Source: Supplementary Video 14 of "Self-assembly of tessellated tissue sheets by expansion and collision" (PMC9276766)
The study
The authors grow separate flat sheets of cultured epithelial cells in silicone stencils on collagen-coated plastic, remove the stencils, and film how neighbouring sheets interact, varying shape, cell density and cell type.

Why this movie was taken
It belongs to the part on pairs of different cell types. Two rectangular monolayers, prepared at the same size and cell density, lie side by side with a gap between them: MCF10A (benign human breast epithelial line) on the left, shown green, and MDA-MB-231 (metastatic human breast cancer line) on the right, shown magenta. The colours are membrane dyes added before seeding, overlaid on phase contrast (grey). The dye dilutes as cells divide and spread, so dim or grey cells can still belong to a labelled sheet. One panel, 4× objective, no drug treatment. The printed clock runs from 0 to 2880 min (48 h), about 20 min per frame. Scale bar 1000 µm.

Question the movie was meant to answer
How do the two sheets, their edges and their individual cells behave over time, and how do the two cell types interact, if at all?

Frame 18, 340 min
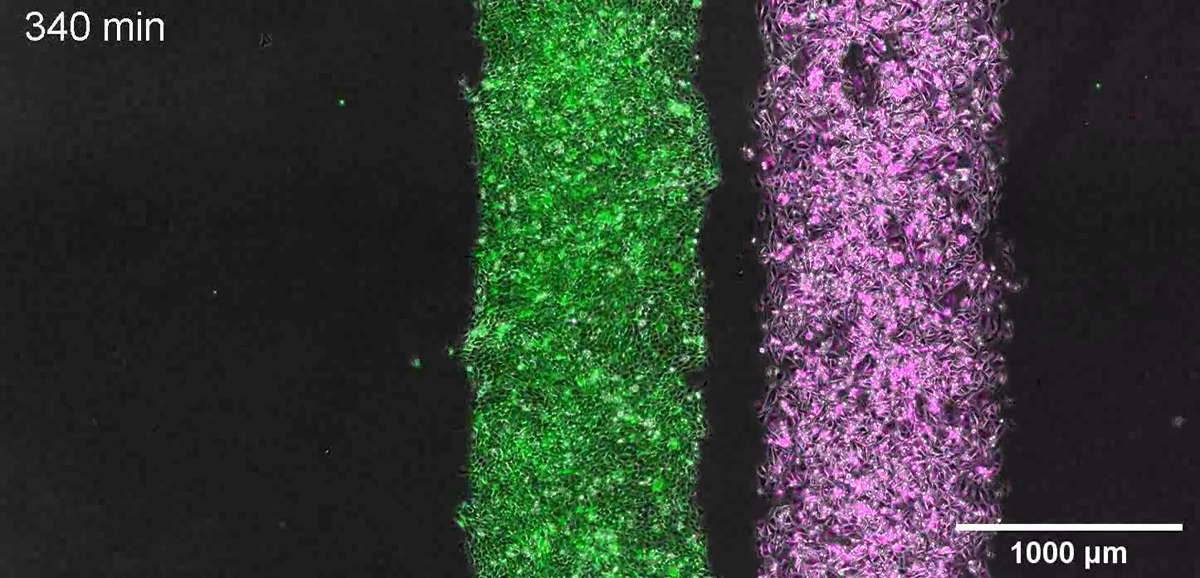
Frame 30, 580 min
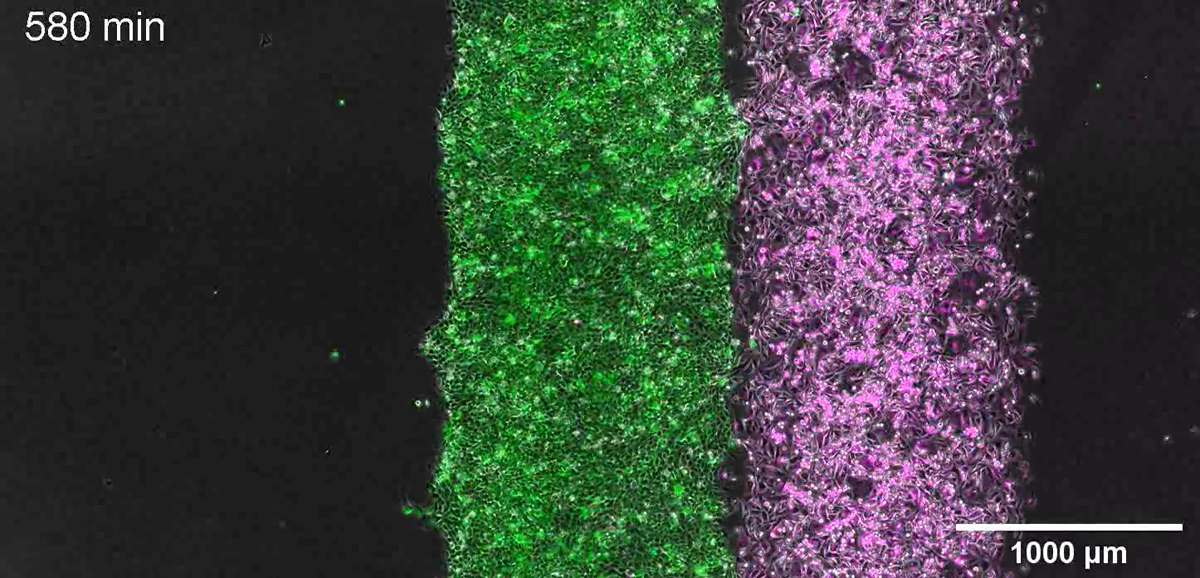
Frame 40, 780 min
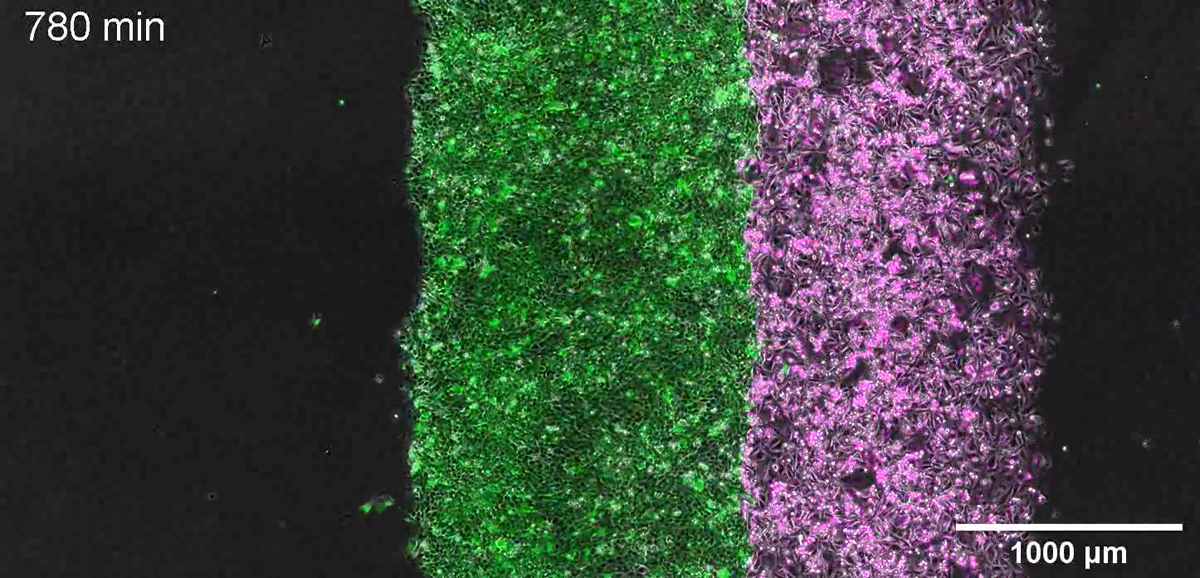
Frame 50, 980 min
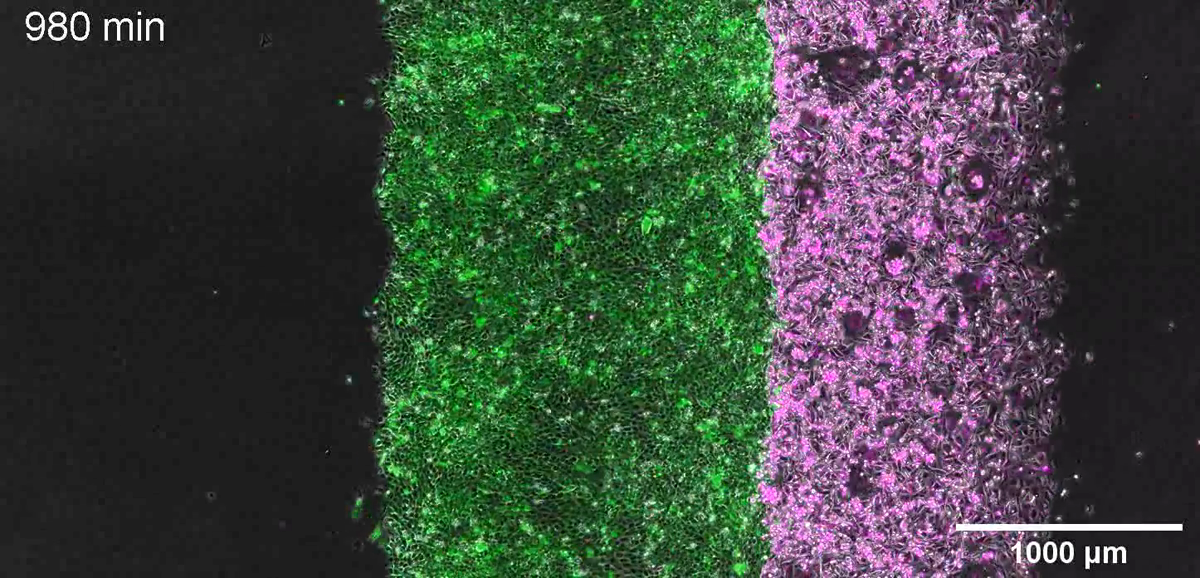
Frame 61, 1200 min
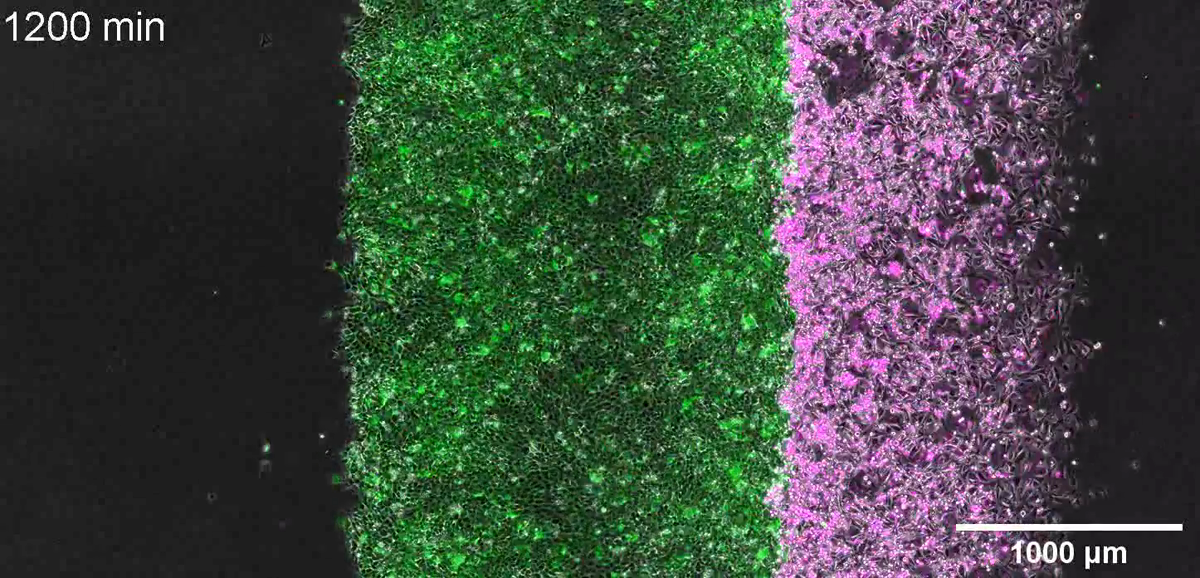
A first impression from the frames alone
Some apparent holes may be occupied by very large, flat MDA-MB-231 cells rather than being bare collagen. Seen: several dark patches are not as empty as the bare gap was. They carry a faint MDA-MB-231 label haze and often a brighter labelled body near the middle, for example discs roughly 100-150 µm across near the early contact front and the old large hole around 1200-1400 min. The old hole rounds up and persists while neighbours are packed around it. When it closes (about 1540-1720 min), an elongated, strongly labelled body lies where it was. Late gaps again surround labelled clumps. Established: MDA-MB-231 cultures can contain polyploid giant cells. Inference: an outspread giant cell could hold territory against crowding and then be squeezed or overrun, so the holes would not by themselves show weak cohesion. Out-of-focus fluorescence, or debris in a true gap, could give the same look.

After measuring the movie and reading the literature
Giant flat cells in two cancer-sheet holes
Two of the large dark holes followed in one breast-cancer cell sheet held something very wide, thin and dyed, probably a giant flat cell; both holes closed within about two to three hours of it balling up, but at least two smaller holes closed without any such event, so whether the cell kept the hole open is untested.

Two limits come first. The film has no nuclear or membrane stain, so a single giant cell cannot be proved. And a control on other holes went against a strict link: at least two of eight usable patches closed with no large body rounding up.

What holds is narrower. The MDA-MB-231 sheet carries dark patches that look like tears. The two conspicuous ones I tracked closely were, late in their lives, wholly or partly covered by something wide, thin and dyed.

Stray light was the main worry. Beside the bright, straight sheet edge, label falls to background within 13 um. In the old hole near the border it instead rises inward between 1220 and 1520 min, to about 30 units in the deepest zone against 2.5 to 4 on bare substrate. The labelled body is a coherent disc with radial texture. Between about 1540 and 1600 min it pulls in to one phase-bright body. The haze leaves with it: clearly labelled interior drops from 78% to 13% although bright neighbours remain. The patch is gone by about 1720 min.

A second hole repeats this about 17 hours later. Its label gathers into a body 62 to 67 um across, against a median of 17 um for isolated bright cells, and the hole is almost closed by 2700 min. This case is less clean: part was bare, and a granular clump lay on it, so a contracting cell cluster is possible.

The bolder idea, that such a cell holds ground against crowding, is untested. Closure sped up after rounding in two of two cases (arithmetic), but both holes were already shrinking, crowding may have caused the rounding, and poorly labelled patches also persist for many hours. Before frame 62 the old hole's centre is brighter than its rim in only 6 of 16 samples and darker in 4, so a single occupant from the start is not shown. I claim nothing about other holes.

No other movie contains this line. Fig. 6c-d, apparently another replicate, pictures a hole with a labelled centre. The authors do not comment on it.

Spontaneous giant cells in unstressed MDA-MB-231 cultures are known (PMC5923373). What is left is two probable examples inside holes of a moving sheet, rounding shortly before those holes closed. The practical point is modest: a dark patch in such a sheet is not always bare.

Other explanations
1. Glare or chroma bleed from neighbours into bare collagen (about 4% for hole 1). Predicts label lowest at the centre and unchanged after rounding; both fail in frames 62-83. It is not excluded for hole 1 before frame 62 or for the smaller patches.
2. A flat patch or cluster of several cells contracting together (about 15% hole 1, 35% hole 2). For: granular clump and two-lobed intermediate at frame 131 in hole 2. Against: single smooth disc in hole 1.
3. Debris over a true gap (about 3-5%). Explains small bright dots, not a 100 um disc with radial texture that condenses.
4. No holding of space: the cell sits in a hole that crowding closes anyway, and crowding may trigger rounding (about 55%). For: both holes shrinking beforehand, at least 2 of 8 patches closing without rounding, and poorly labelled patches persisting. Against: acceleration after rounding in 2 of 2.
5. Fate of the rounded cell (mitosis, death, being overrun): cannot tell; hole 1's body is lost by about frames 88-90 and hole 2's looks irregular by frame 140.

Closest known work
PMC5923373 (opened, a check, passages): spontaneously arising giant cells are particularly enriched in lines such as MDA-MB-231, with Figure 3 showing them in non-stressed cultures. Same: cell line, no drug, giant cells. Differs: still fluorescence images; the passages read do not treat sheets, holes or space-holding. Left as new: two probable occupants seen inside holes of a moving sheet, rounding up shortly before those holes closed.
PMC13455339, PMC9960874 (abstracts only): drug-induced giant MDA-MB-231 cells. PMC6199859 (abstract only): drug-induced flat giant A549 cells with time-lapse. Searches on giant cells with monolayer voids or crowding found no match.

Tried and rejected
Glare: tested with the straight sheet edge and the same holes after rounding; rejected for frames 62-83 of hole 1. First segmentation fragmented holes and showed core about equal to rim; replaced by a smoothed mask. Lifetimes of labelled and unlabelled patches: uninformative, 719 tracks, mostly 1-2 frames. Control on ten other long-lived patches: two lay under the scale bar or its label and were dropped; in several of the other eight the mask lost or merged the patch, so only two clear closures are counted. Body-size thresholds failed for hole 1 at frames 84 and 87 and hole 2 at frame 137, and frame 81 (142 by 63 um) is probably merged with neighbours. Same occupant of hole 1 since frame 1: not supported.

